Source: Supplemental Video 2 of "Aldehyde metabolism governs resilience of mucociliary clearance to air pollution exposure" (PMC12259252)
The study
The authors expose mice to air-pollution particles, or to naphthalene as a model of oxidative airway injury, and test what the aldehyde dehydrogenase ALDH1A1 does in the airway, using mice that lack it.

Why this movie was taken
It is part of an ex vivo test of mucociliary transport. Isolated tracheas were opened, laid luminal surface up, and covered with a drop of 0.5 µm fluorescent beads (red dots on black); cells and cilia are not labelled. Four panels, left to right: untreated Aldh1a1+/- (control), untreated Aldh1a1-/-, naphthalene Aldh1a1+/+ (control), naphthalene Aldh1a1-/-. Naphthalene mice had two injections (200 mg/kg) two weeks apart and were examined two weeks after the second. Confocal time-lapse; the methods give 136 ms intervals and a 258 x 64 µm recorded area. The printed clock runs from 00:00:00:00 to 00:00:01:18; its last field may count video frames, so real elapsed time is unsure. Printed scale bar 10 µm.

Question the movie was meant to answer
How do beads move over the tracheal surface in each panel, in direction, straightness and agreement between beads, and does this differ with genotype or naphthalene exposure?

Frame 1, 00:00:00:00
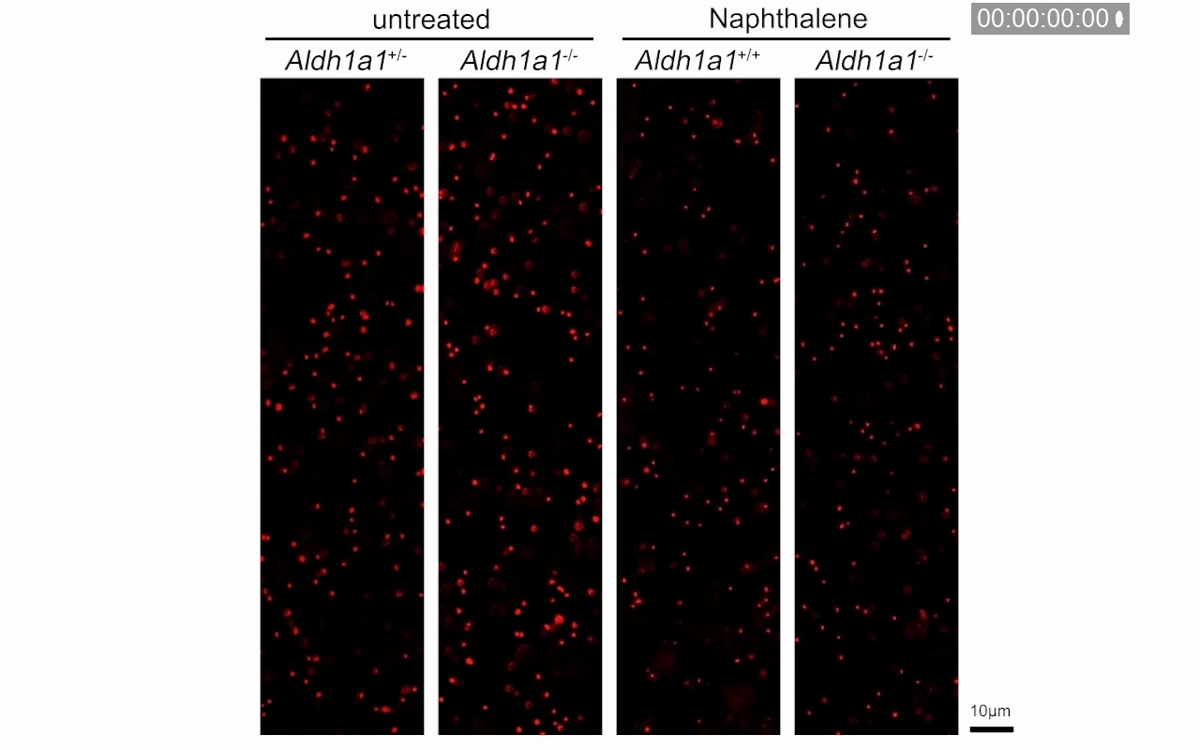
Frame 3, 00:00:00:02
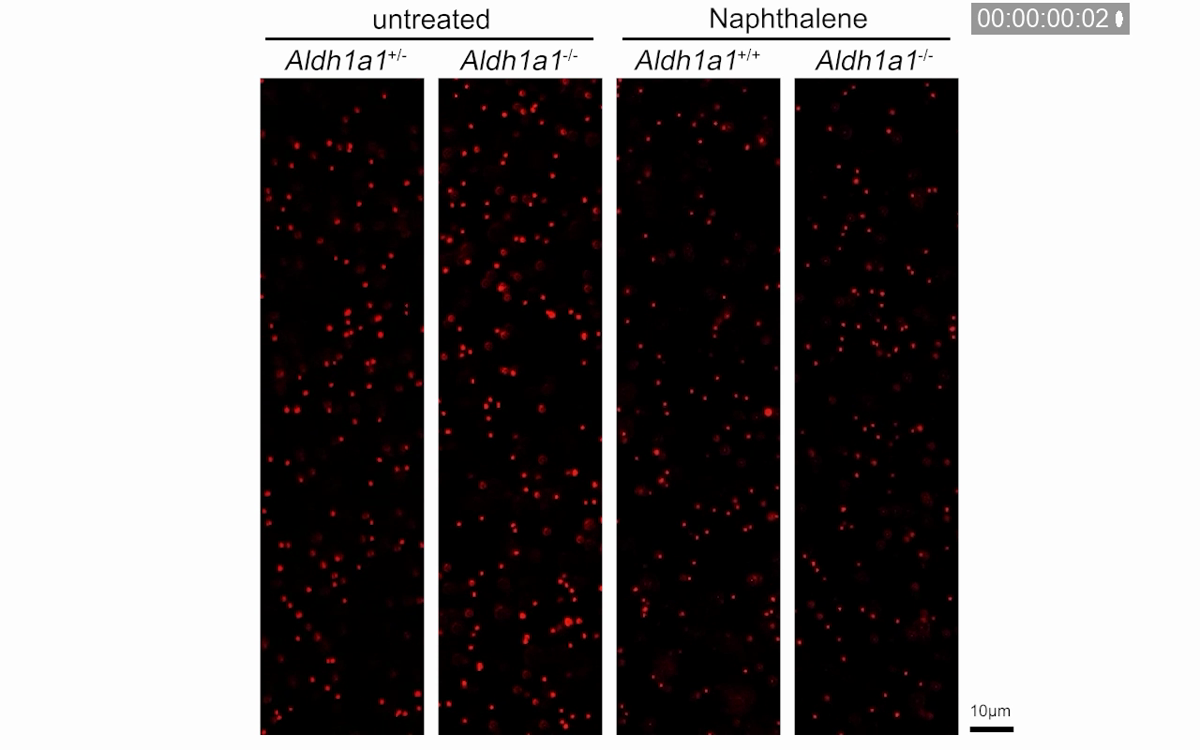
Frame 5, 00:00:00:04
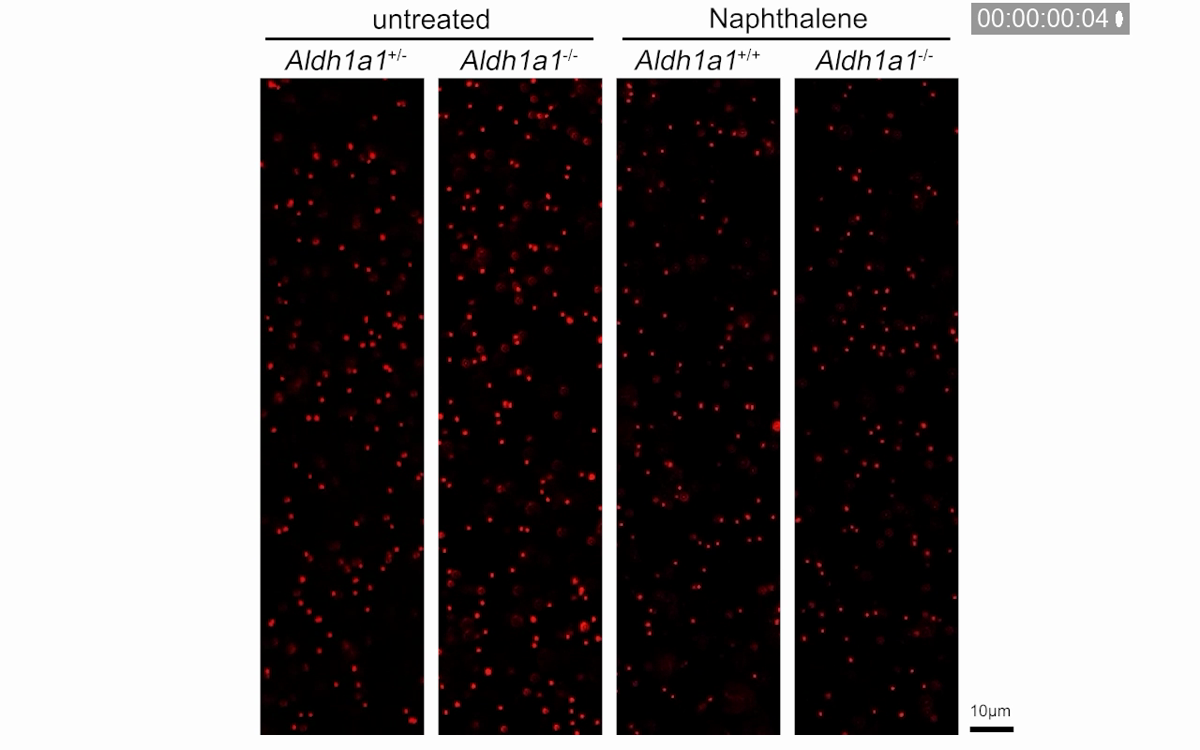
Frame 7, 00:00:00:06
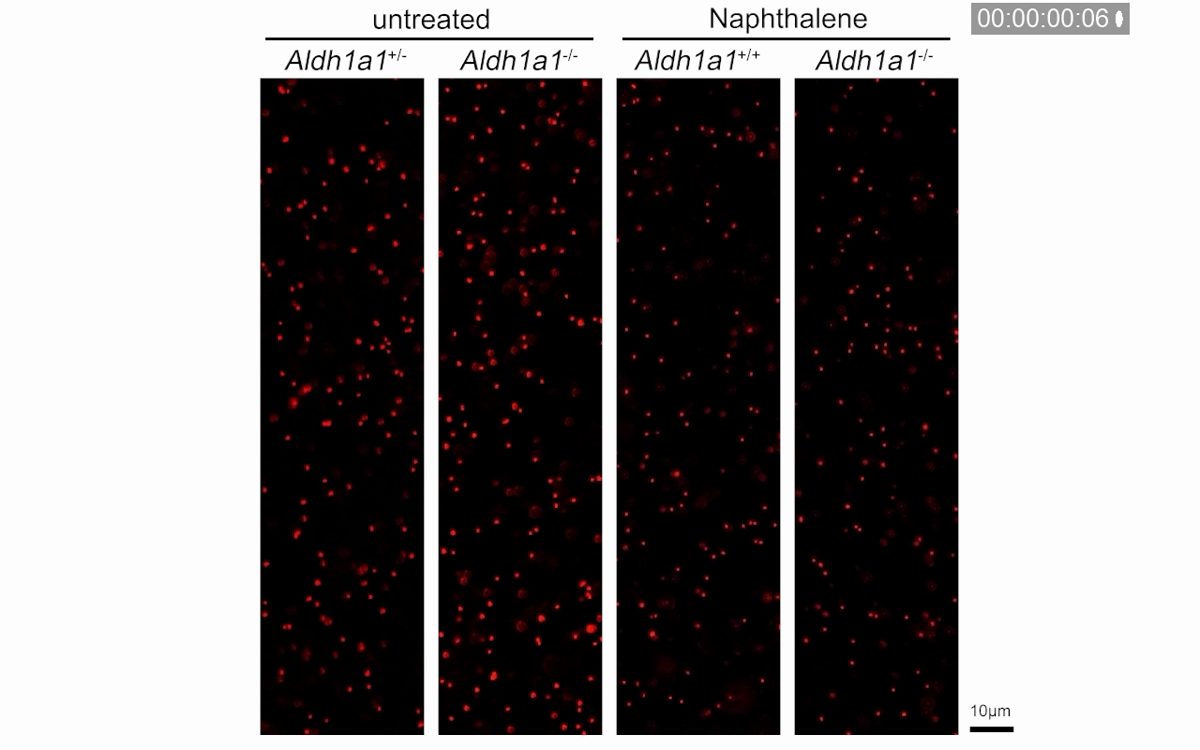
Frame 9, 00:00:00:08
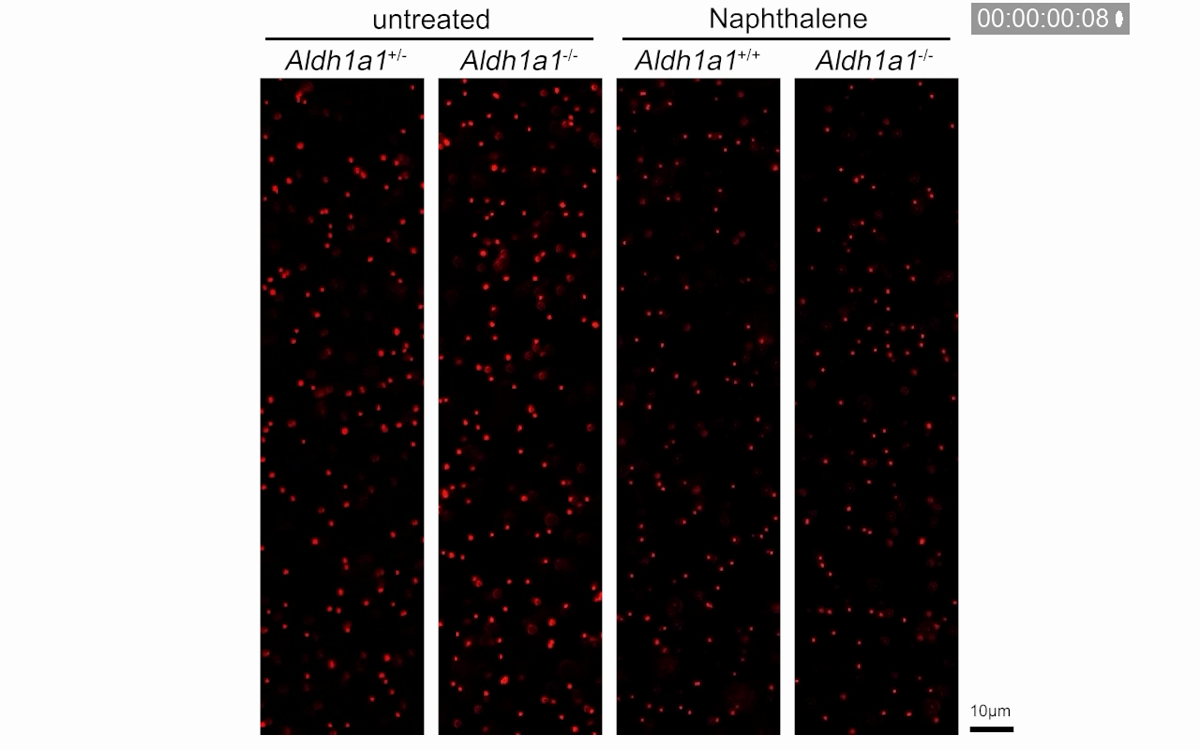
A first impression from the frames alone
Residual transport in the injured, enzyme-deficient trachea is a graded, one-sided creep, not a uniform stall. The frames show most beads drifting slowly toward one shared side for the whole movie. Beads near the upper end barely move, and those in the lower field reach about a fifth of the heterozygote's pace. A uniform stage drift should carry the whole field equally. Inference: a few working ciliated cells, a partly misaligned patch, or fluid dragged from an active area outside the field produces the gradient. Transport failure may then be patchy, with the field at the edge of a cilia-poor zone. Only one field is shown, and a bulk shear in the bead drop could look similar.

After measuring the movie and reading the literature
Near-stalled airway field still has sheared drift
In one recording of an injured mouse trachea lacking the enzyme, beads jitter almost in place at one end of the view but drift steadily to one side at the other, a smooth fluid shear whose cause cannot be read from the movie and whose slope is not special to this tissue.

The cause cannot be tested here: there is no cilia-blocked run, no height series and no cilia image of this field. What can be measured is the motion.

The first reader's observation holds, in the one recording available. Beads at the top of the naphthalene Aldh1a1-/- panel make no net rightward progress (-0.06±0.14 px per frame); those at the bottom drift right at 1.64±0.12. The rise persists throughout, appears without track linking and exceeds shuffled data however the tracker is biased. It climbs over the upper half, then levels off. The lower field moves at about 0.23 of the heterozygote's speed.

Stage drift would carry all beads together; rotation would need a change of vertical velocity across the width, which is absent. The upper beads are not stuck: they jitter as freely as the lower ones. This is weak shear in watery fluid.

It is not a signature of injury plus enzyme loss. The still end beside a drifting end is seen in 1 of 12 bead panels, but an uninjured knockout has a gradient twice as steep. The average flow here is so weak that the gradient spans nearly its whole range.

Uneven ciliary drive fits the paper's patchy cilia after injury, but those sections are lung airways. Slow flow under the cover glass, or tilted tissue sampled at varying height, could look alike; bead speed is known to vary with height.

The paper calls the motion erratic and scores ten random beads for direction and straightness. In 3 of 3 slow panels, independent jitter over a weak smooth flow accounts for the reduced uniformity. In the main panel neighbouring beads share no leftover motion; the test would catch conflicting patches of 0.3 px/step in 190 of 200 trials, but misses weaker ones. One of six runs, in another panel, was slightly positive. Against a wider claim, this movie's uniformity (0.74-0.80) lies above all three published mice (about 0.33-0.5), so their scores remain unexplained.

Patchy transport in mouse trachea is known (PMC8959816), and simulations give weak local flow over sparse cilia. This is a new case of a known kind. Reporting velocity beside uniformity on the raw records would separate weak flow from misdirected flow. Time and scale are uncertain: the video skips source frames and the printed bar disagrees with the stated area.

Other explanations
1. Slow bulk or return flow in the closed chamber (tissue glued under a cover glass), about 25%. For: faint reversal at the top; steady for the whole movie. Against: nothing decisive.
2. Tilted or curved tissue, so one focal plane samples different heights, about 20%. For: opened trachea; bead speed varies parabolically with height above cilia (PMC5510807). Against: equal diffusion along the field. Brightness and halo do not change along the field (rho -0.06, 0.06), but focus cannot report height above tissue; a weak halo-speed link (rho -0.13, p=0.04) goes slightly the other way. Not excluded.
3. Beads trapped in mucus at the top: under 5%.
4. Stage drift or rotation as main cause: under 3%.
5. Tracking bias or noise: excluded.
6. Specific to injury plus enzyme loss: not supported.

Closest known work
Nearest opened: PMC8959816. Mouse tracheal walls move particles in discontinuous patches or streams, often indirectly, over sparse scattered ciliated cells. Same: uneven tracheal transport. Differs: larger scale, mucus, no injury, no velocity profile within a field in the passages read.
PMC12779159 (opened): simulated sparse cilia clusters give weak swirling flow, dense ones directed flow. Same: weak uneven flow at low density. Differs: model; I find no swirls above about 0.3 px/step.
PMC5510807 (opened): bead speed over nasal cilia is parabolic in height. Same: shear in bead flow; supports the tilt rival.
PMC8008965 (opened): opened mouse trachea with beads; nNOS loss impairs flow; it reports velocity together with direction agreement, which the source paper does not.
Ramirez-San Juan 2020 (PMC9355487, not available; known only as cited in PMC12779159): cilia heterogeneity in mouse trachea. Possibly closest in mechanism; not read.
Left as new: the measured in-field profile at near-zero flow, and the check that jitter over smooth weak flow accounts for the low uniformity in these movies.

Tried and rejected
Rigid rotation; adhesion or gel trapping; focus-halo change along the field (insensitive to height); tracking prior; stationary landmarks in the slow panel (none usable, correlation 0.17); matching Fig. 5A's panel to the movie (resolution too low, slopes differ); patches of conflicting flow in the main panel (none at or above about 0.3 px/step). Dropped from the first version: the suggestion that this panel's quarters match the published dots, because the whole-field value does not. Absolute speeds are not trusted because clock and scale bar disagree with the Methods.

